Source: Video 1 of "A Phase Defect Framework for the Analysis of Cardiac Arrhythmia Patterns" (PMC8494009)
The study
The authors analyse electrical activation patterns in simulations and in isolated, Langendorff-perfused rabbit hearts, comparing two ways of marking them: phase singularities (PSs, points around which all phases are present) and phase defect lines (PDLs, lines across which phase changes abruptly).

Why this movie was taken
It is a processed optical mapping recording of ventricular tachycardia in one of six hearts (which one is not stated). Two cameras image opposite sides of the epicardium, shown left and right; which is left or right ventricle is not labelled. Contraction was suppressed with blebbistatin. Top row: fluorescence normalised per pixel as transmembrane voltage (blue 0, yellow 1). Bottom row: activation phase from the Hilbert transform, on a cyclic colour scale (0 and 2π both blue). Overlays: grey, wave front; black, PDL; + and −, counterclockwise and clockwise PSs. Recorded at 1,000 frames per second; printed clock 501 to 601 ms, about 1 ms per frame. No scale bar.

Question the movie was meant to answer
How do wave fronts travel over the epicardium during tachycardia, and where and for how long are PSs and PDLs detected?

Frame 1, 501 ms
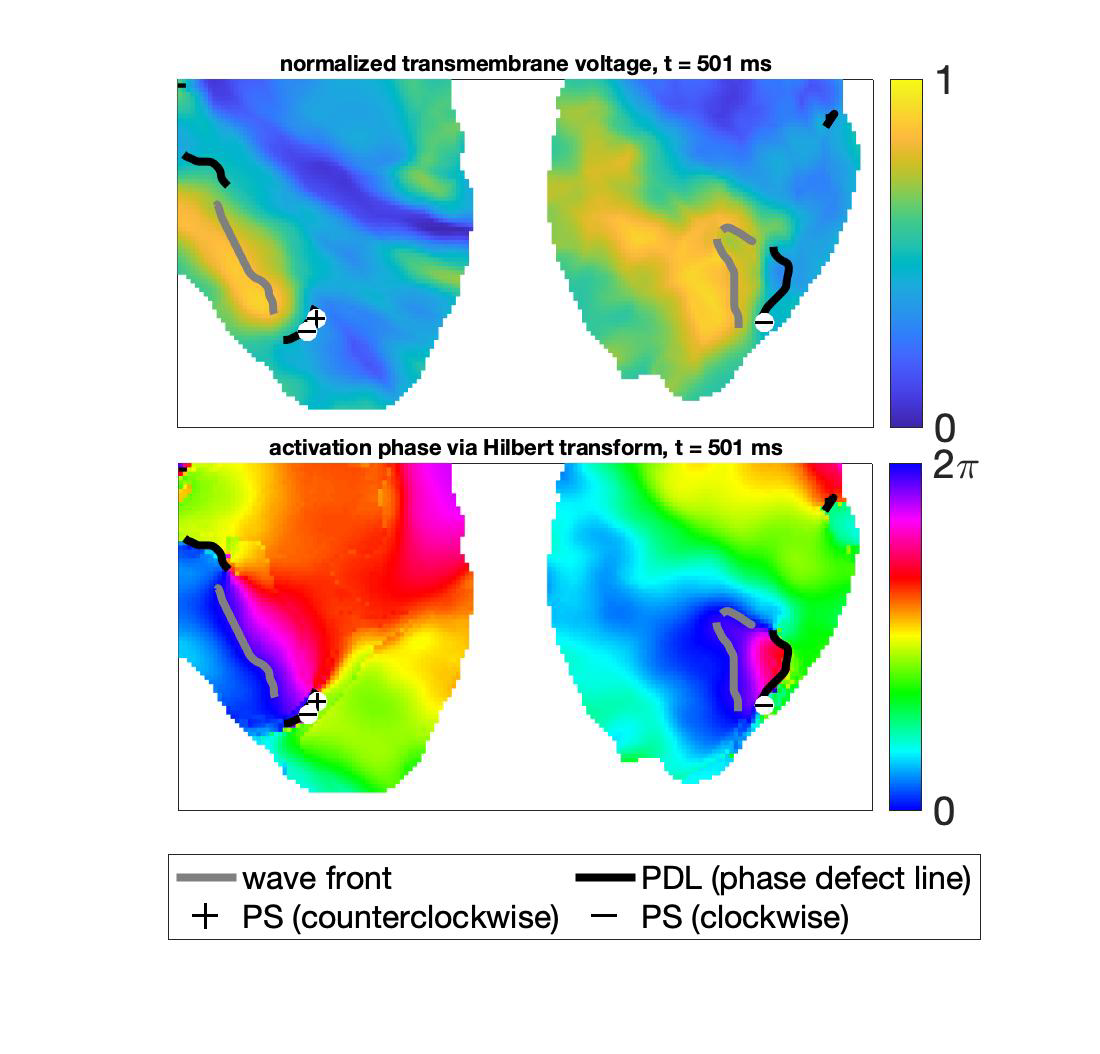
The system is a rabbit ventricle kept alive by perfusion through its coronary arteries, with blebbistatin blocking actomyosin so that a voltage dye reports membrane potential without contraction. Normally, ventricular myocytes fire once per beat: sodium current drives the upstroke, gap junctions pass it to neighbours, and refractoriness stops it turning back. In ventricular tachycardia, rapid activation can persist through re-entry, in which a wave circles tissue that is refractory or blocked, or through a focal source. The experiment asks whether such turning points are better described as singular points or as lines of phase discontinuity, which may mark conduction block.

Here activation is already uneven. In the left view, a depolarised band lies along one lateral edge, its front facing tissue late in its cycle, whereas the apical myocardium is at an earlier recovery phase. PDLs bound both ends of the front: a longer one without a PS at the basal end, and a short one with a closely spaced, opposite-handed PS pair at the apical end. In the right view, excitation is broader, and its front faces a thin strip of late-phase tissue ending at a PDL, with myocardium at an earlier recovery phase beyond. The wave is probably blocked there, but one frame cannot show whether the clockwise PS at its apical end marks sustained rotation.

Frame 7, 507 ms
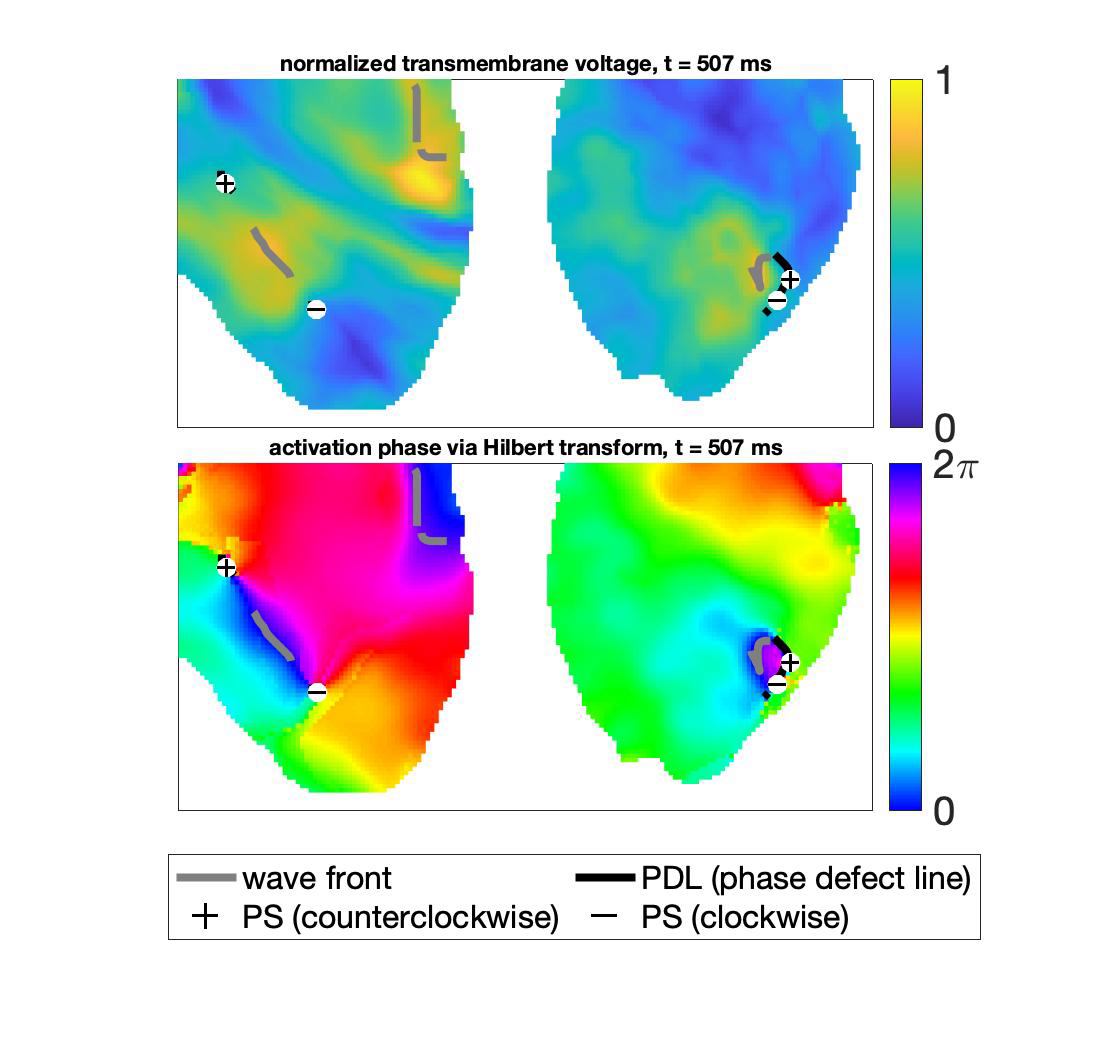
In the left view the wave is squeezing through a narrowing corridor of excitable myocardium. Its front edges inward and shortens, while the tissue behind it moves on in phase and loses voltage. A counterclockwise PS settles at its basal end and a clockwise one at its apical end, as expected if both ends curl around block in figure-of-eight re-entry, though 6 ms is too short to show a full turn. The PDLs at both ends shrink almost to nothing, probably because the phases on their two sides are converging. Near the base at the opposite edge, late-phase myocytes depolarise and a second front enters, arriving either from unseen epicardium or from deeper muscle.

In the right view most myocytes are repolarising, and the front closes on the last late-phase pocket. Tissue beyond the PDL keeps recovering without firing, supporting block. The PSs there change number and sign from frame to frame along a broken PDL, so that clockwise PS is weak evidence of a rotor.

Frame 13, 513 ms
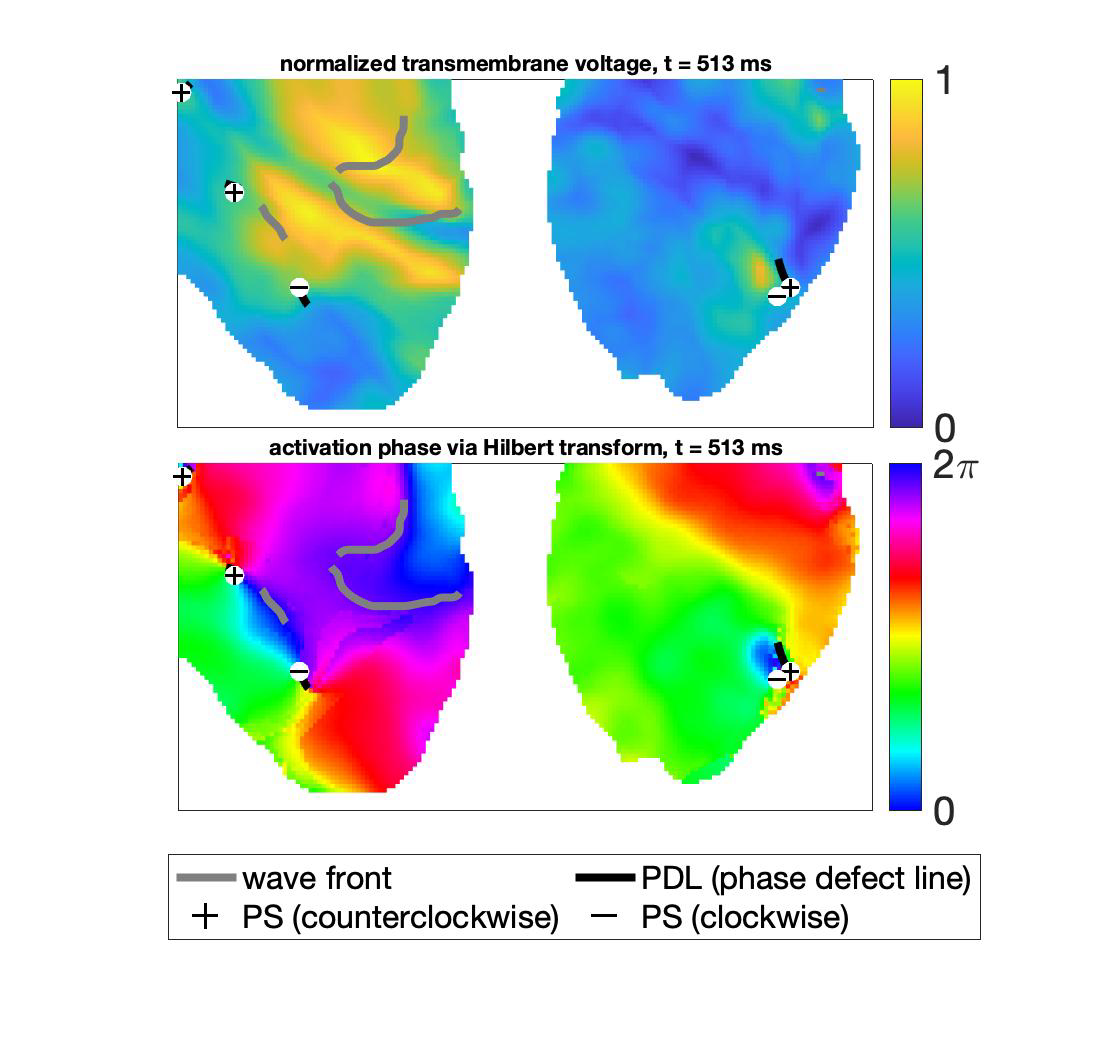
Two waves are now exciting the middle of the left-view myocardium. The one that entered near the base spreads inward and apically, while an oblique band beyond the corridor depolarises along most of its length within about 5 ms. That is probably fast conduction along epicardial fibres or breakthrough from deeper muscle, as the corridor front itself barely advances. High voltage lies ahead of the drawn fronts, so these phase contours trail the upstroke, and the basal contour's late jump need not be a true conduction speed.

The corridor's opposite-handed PSs draw closer together, consistent with a narrowing path. Each drops out for 1–3 ms while a short PDL remains, so they are less settled than I suggested. Most apical myocytes advance in phase without firing and are probably regaining excitability, but those at the lateral margin opposite the corridor, next to the far end of the oblique band, have begun to depolarise.

In the right view the last late-phase pocket fires and its front vanishes by 510 ms. The PDL outlasts it, separating just-excited myocytes from recovering ones, which fits block better than a rotor.

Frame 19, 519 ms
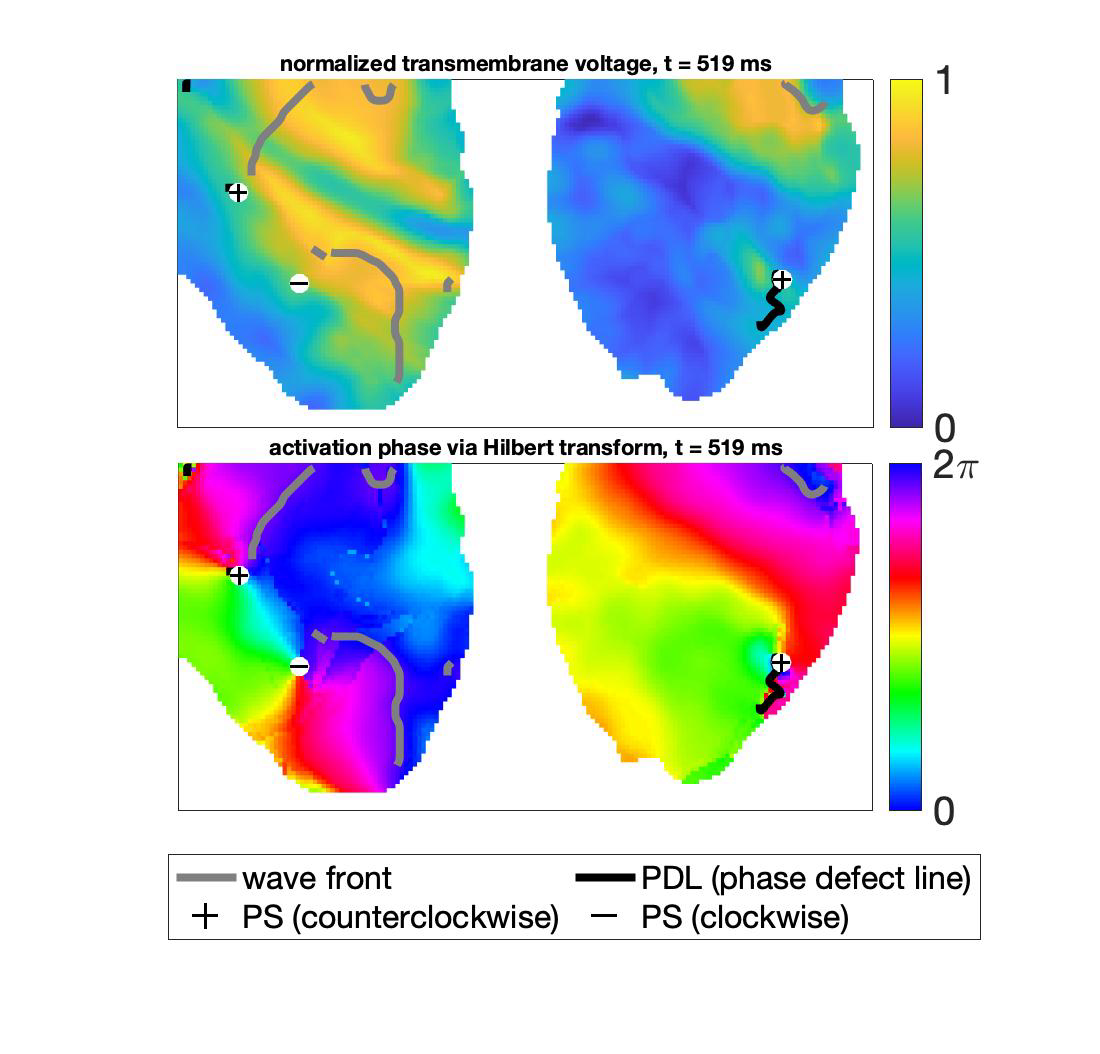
In the left view, the corridor wave and the wave from the opposite edge have merged, and the combined excitation has split into a basal and an apical front. By 515 ms the basal front connects to the counterclockwise PS, and by 519 ms it has swung from pointing apically to pointing toward the base. The apical front swings clockwise around the other PS. Each turns in the direction its sign predicts, which strengthens figure-of-eight re-entry, though neither has completed a circuit. Both PSs are detected throughout and hardly move, so they look steadier than before, and the clockwise one persists after its PDL disappears.

The apical myocardium is now firing too, from the opposite lateral edge inward: the edge, already rising at 513 ms, is near its peak by 519 ms, while the middle is still depolarising. The phase contour there, first drawn at 517 ms, trails this upstroke and joins the apical front by 519 ms. This may be the oblique band's excitation spreading apically or a hidden wave surfacing.

In the right view, basal myocytes depolarise and a front enters while the rest sits near its voltage minimum. The lateral PDL shrinks, then regrows apically as its PSs fluctuate, suggesting a shifting phase boundary more than a stable rotor.

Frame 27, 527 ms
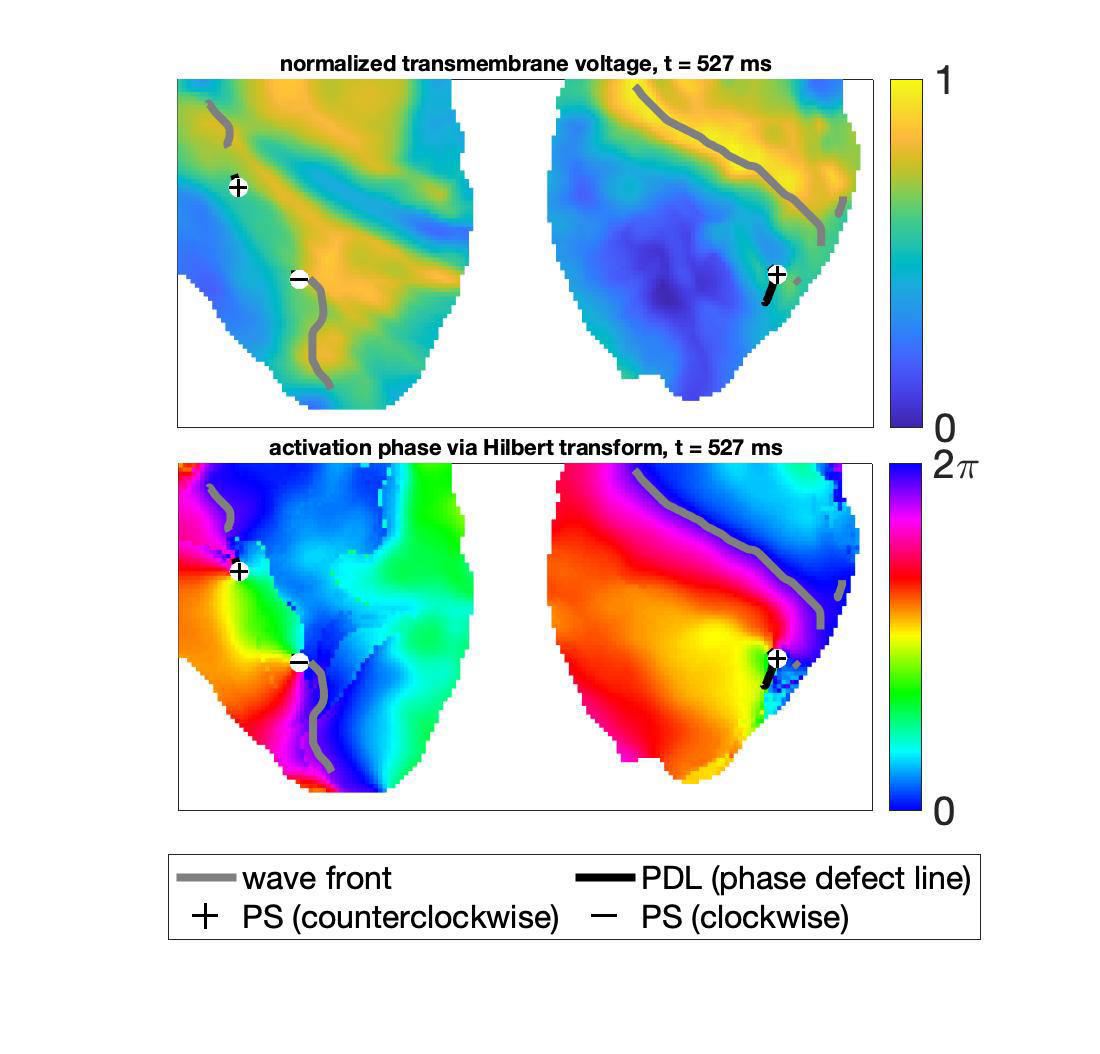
Both left-view waves keep turning, now toward the lateral myocardium that feeds the corridor. The basal front sweeps counterclockwise over the top of its PS and shortens near the edge, while the apical front swings clockwise from beside its PS to directly apical of it. Between them, the lateral myocytes stay near minimum voltage but advance from early to later recovery phase, probably regaining excitability. If the fronts meet there, the corridor could be re-excited, closing a figure-of-eight; that has not yet happened. Both PSs stay nearly fixed, with almost no PDL, probably anchored by block or slow conduction.

In the right view, the basal wave broadens into a long oblique front advancing apically, with high voltage still leading the contour. The apical myocytes remain low, ready to fire. At the lateral PDL, extra PSs appear and vanish by 524 ms, leaving one counterclockwise PS at its basal end. Patchy phase and modest voltage beside it suggest weak activation, so rotation there remains uncertain.

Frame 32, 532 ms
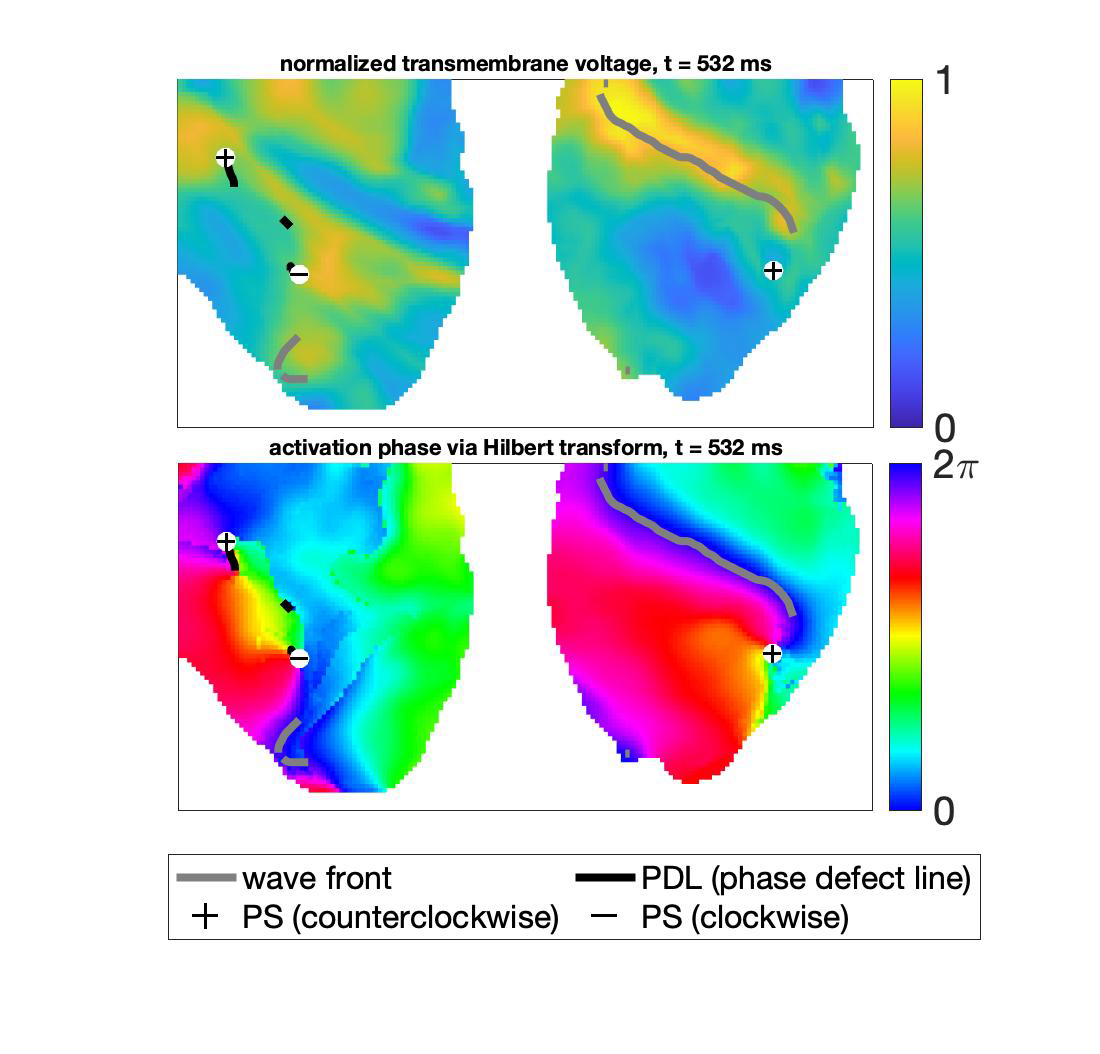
In the left view, both waves still seem to be turning toward the lateral myocardium, but the corridor has not re-fired. Myocytes between the waves move later in phase and rise modestly in voltage. The basal front contour shrinks and disappears by 531 ms, although nearby lateral tissue stays strongly depolarised, so this need not mean the wave died. The apical front hooks toward the lateral edge. The counterclockwise PS shifts basally, trailing a new PDL, and short PDLs appear between the two PSs. Late-phase myocytes here abut recently excited ones, probably refractory, suggesting a line of block along the corridor's inner side and making its PS less fixed than I described.

In the right view, the main front advances apically as its lateral end swings counterclockwise around a nearly stationary PS. The adjoining PDL disappears by 530 ms, so rotation is now more plausible, though only part of a turn is visible. Separately, apical myocytes at the opposite edge begin firing, probably as a hidden wave arrives.

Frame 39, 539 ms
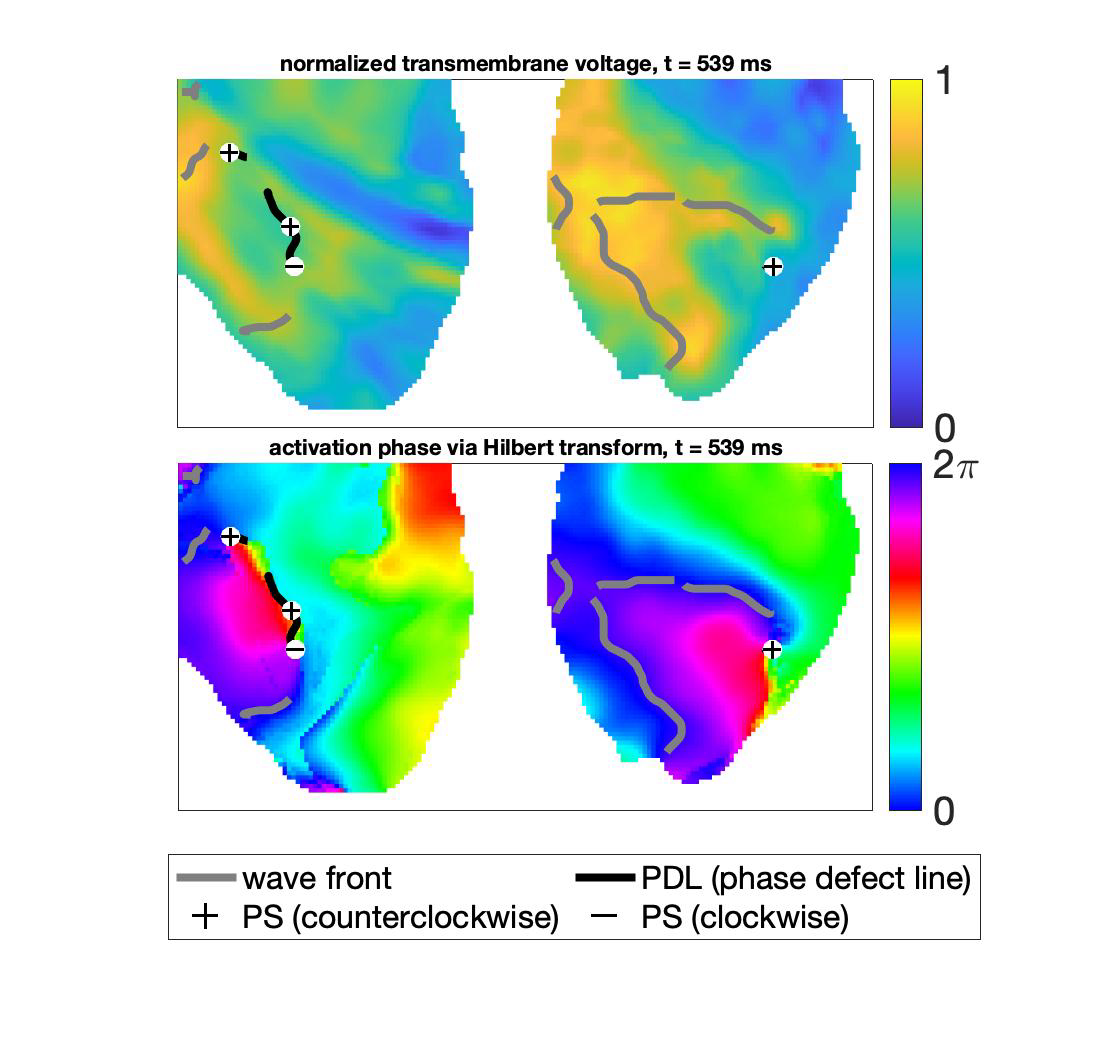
In the left view, the two waves are now re-exciting the lateral myocardium that feeds the corridor, the step figure-of-eight re-entry needed. Myocytes along the lateral edge depolarise as a continuous band much like that at 501 ms. Both ends of this edge lead, and its middle reaches half-depolarisation about 9 ms later, at 534 ms, as expected if two waves converge. The basal front contour returns by 534 ms, so the wave had not died, and swings counterclockwise to the lateral side of its PS while the apical front turns toward the base. The long middle stretch rises almost together, so a wave from unseen epicardium could also contribute. The PDL lengthens along the corridor's inner side, fluctuating as it does, between late-phase and recovering myocytes, which fits block there. An extra PS on it changes between 538 and 539 ms, so is not a second rotor.

In the right view, the apical-edge wave grows inward and its depolarisation joins the basal wave's by 537 ms, before the trailing contours meet. Together they close on a late-phase wedge beside the counterclockwise PS. That PS stays put without a PDL as the front turns above it, supporting rotation, though the merging wave could cut it short.

